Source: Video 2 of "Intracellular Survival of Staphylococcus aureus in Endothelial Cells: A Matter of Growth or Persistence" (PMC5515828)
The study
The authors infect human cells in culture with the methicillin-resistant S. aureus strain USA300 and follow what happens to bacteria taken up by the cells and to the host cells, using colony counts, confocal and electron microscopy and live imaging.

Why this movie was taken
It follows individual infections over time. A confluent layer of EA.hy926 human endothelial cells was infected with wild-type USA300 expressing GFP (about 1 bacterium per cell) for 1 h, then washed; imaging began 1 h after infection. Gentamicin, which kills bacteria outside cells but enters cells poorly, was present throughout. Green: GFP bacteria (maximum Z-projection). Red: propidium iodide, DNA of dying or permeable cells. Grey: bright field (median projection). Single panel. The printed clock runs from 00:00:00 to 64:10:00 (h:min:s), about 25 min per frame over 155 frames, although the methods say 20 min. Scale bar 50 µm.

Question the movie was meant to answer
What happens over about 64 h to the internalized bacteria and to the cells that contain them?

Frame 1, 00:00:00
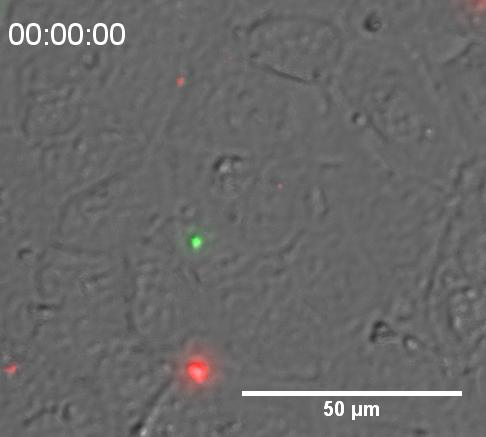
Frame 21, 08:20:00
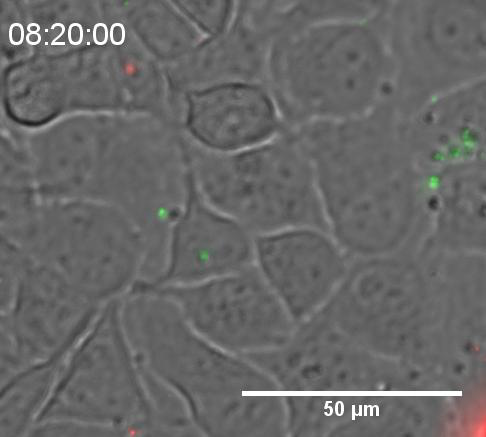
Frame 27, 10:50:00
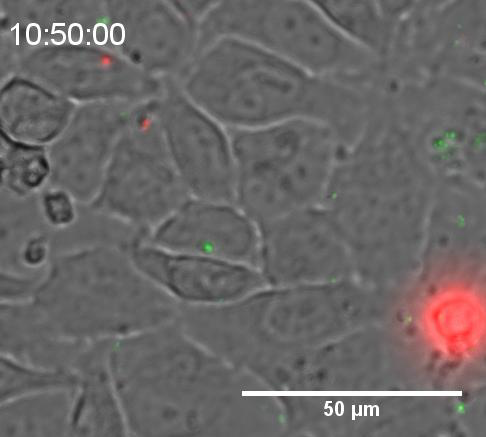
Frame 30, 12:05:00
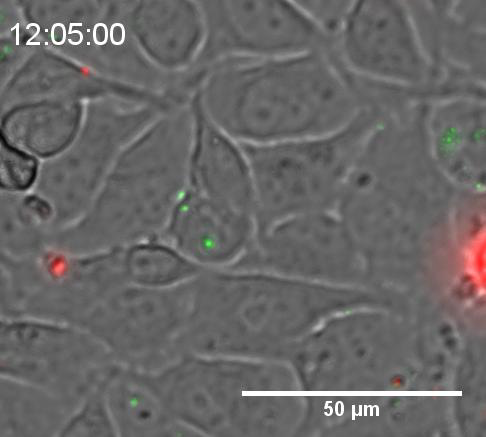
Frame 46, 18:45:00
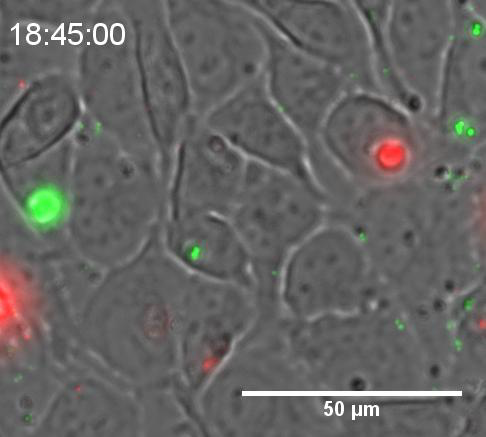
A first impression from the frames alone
Long quiet phase at low load, then late fast outgrowth without a visible new infection. Seen: one compact GFP focus loses most of its signal in the first 4 h, returns slowly to about its starting level by frame 41 and stays small until about frame 54. It then rises past every earlier value from frame 58 and fills much of the host. No GFP cluster visibly joins it at the switch. Known: S. aureus can persist in cells as slow or non-dividing bacteria and can escape vacuoles. Inference: one sheltered compartment changed state after about a day. Dormancy exit, loss of balance between killing and division, or late vacuole escape could each explain this.

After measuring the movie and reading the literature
Bacteria dim, recover slowly, then multiply after a day
In one infected human endothelial cell, one tiny group of Staphylococcus fades over the first four hours, slowly regains its brightness and becomes two-lobed, nearly stalls, and only about 23 hours into the film starts the fast growth that fills the cell.

What could not be tested comes first: these movies carry no marker for division, viability, pH or vacuole, and my attempt at a population onset-time distribution failed because tracks jumped. So the cause of the late switch is open.

What is seen, in one focus out of one followed in this movie, is a clear course. Brightness fitted to unclipped pixels halves between frames 4 and 11 with no widening of the spot, and stays low to frame 21. It climbs 2.6-fold by frame 34 (doubling 4.3 h), nearly stalls until frame 56 (about 15 h), and turns upward at frame 57, clock 23:20, with a rough doubling of 1.9 h. No second cluster visibly joins in frames 51-62, though a single dim newcomer could be missed.

The interpretation needs trimming. The first day is not one quiet phase: the focus becomes two-lobed at frames 43-46, which suggests that a few bacteria had divided, without proving it. GFP recovery could account for part of the slow rise. Nor is the early fade special: 29 of 41 tracked foci in the field lost over 30% by frames 9-11, while bright-field focus was settling. The growing mass stays compact and rounded, which fits a confined compartment weakly. At frames 36-39 the focus lies on a faint cell boundary, so even the host assignment is an inference there.

A late outgrowth occurs in one other infection, Video4: a dim cluster is flat to frame 32, bright grains then appear inside it, and it reaches three to five times its earlier signal by frames 44-48. It has no slow rise and no stall, and its first step, 1.7-fold in one frame, is too quick for growth alone. It therefore supports delayed outgrowth, and speaks against a general multi-stage course. Both cases share one culture field. The mutant control was not available, since the file named Video5 is the wild-type field.

The source paper pictures this very cell in Figure 3A and describes proliferation within 48 h, but plots no curve and names no delay. The nearest published work, in osteoblasts, already reports bacteria that start to replicate after variable delays, slow and fast classes, and constrained round growth. Endothelial work places USA300-lineage bacteria in LAMP-1 compartments.

This is a real, well-resolved example of delayed intracellular outgrowth, a new case of a known kind. What remains new is an order of stages in a single focus.

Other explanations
The rivals overlap, so the figures do not sum to one.
1. True dormancy then waking: about 10%. For: flat minimum (frames 11-21), near-stall. Against: 2.6-fold rise and lobing well before the fast phase.
2. Early dip is population-wide GFP or optical loss, not a state of this focus: about 75%. For: 29 of 41 foci lost over 30% by frames 9-11, median ratio 0.55; bright-field focus shifts in the same hours. Against: width unchanged; this focus fell to 0.30, below the lower quartile (0.32); 2 of 41 rose. Bleaching, quenching and killing not separable.
3. Late vacuole escape triggers the fast phase: about 20%. For: rate rises about 8- to 10-fold over the stall; the source paper's electron microscopy finds under 5% of bacteria with a visible vacuolar membrane. Against: compact round mass; LAMP-1-positive growth in other endothelial work.
4. Balance of killing and division tips late: about 20%; not testable here.
5. A second cluster or new infection at frames 54-58: about 4%. Against; gentamicin present.
6. Clipping makes the plateau: about 5%. Against: unclipped fit, aperture and area all nearly flat.
7. The slow rise of frames 21-34 is GFP recovery or refocusing, not growth: about 30%. For: width falls slightly, to about 1.7-2.0 µm, as peak brightness rises, and lobes are seen only later. Against: the total also rises, not just the peak, and lobing follows.

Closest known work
NEAREST: PMC12478902 (opened, passages): single-host-cell real-time imaging of GFP S. aureus in osteoblasts, with non-replicating bacteria and 'some that started to replicate after variable delays', slow and fast replicative classes, irregular or constrained circular growth. Same: variable delay, slow and fast phases, round compact mass, lysis. Differs: osteoblasts, other strains, 24 h window, hourly frames. Left as new: only the order fade, slow rise, near-stall, fast growth in 1 endothelial focus, with onset about 24 h after the start of infection.
PMC7714425 (opened, passages): USA300-lineage strains replicate in LAMP-1 compartments of HUVEC, then decline or hold. Differs: fixed time points.
PMC7198484 (opened, passages): reversible intracellular persisters divide again after antibiotic removal. Differs: no drug is withdrawn here.
PMC12333996 (opened, passages): in macrophage phagolysosomes a subset eventually proliferates. Differs: macrophages.
PMC9900177 (abstract only): phagolysosomal oxidants quench GFP in S. aureus; a lead for the fade.

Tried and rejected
- Defocus as the sole cause of the dip: width did not grow.
- Clipping as the cause of the plateau: unclipped fit nearly flat.
- Joining cluster at frames 51-62: none seen.
- Full-field onset distribution: backward tracking recovered the main focus (9.7k at frame 58, 22.6k at frame 65), but most other tracks jumped to the wrong object or to propidium-iodide cells; no population figure claimed.
- Video3 tracking and the first Video4 tracking lost their targets; Video4 was redone with anchors and checked by eye. Two anchors may help shape its curve.
- Mutant control: Video5.AVI is the wild-type field.
- Multi-stage course as a general pattern: not kept, because Video4 shows a flat signal and an abrupt step instead.

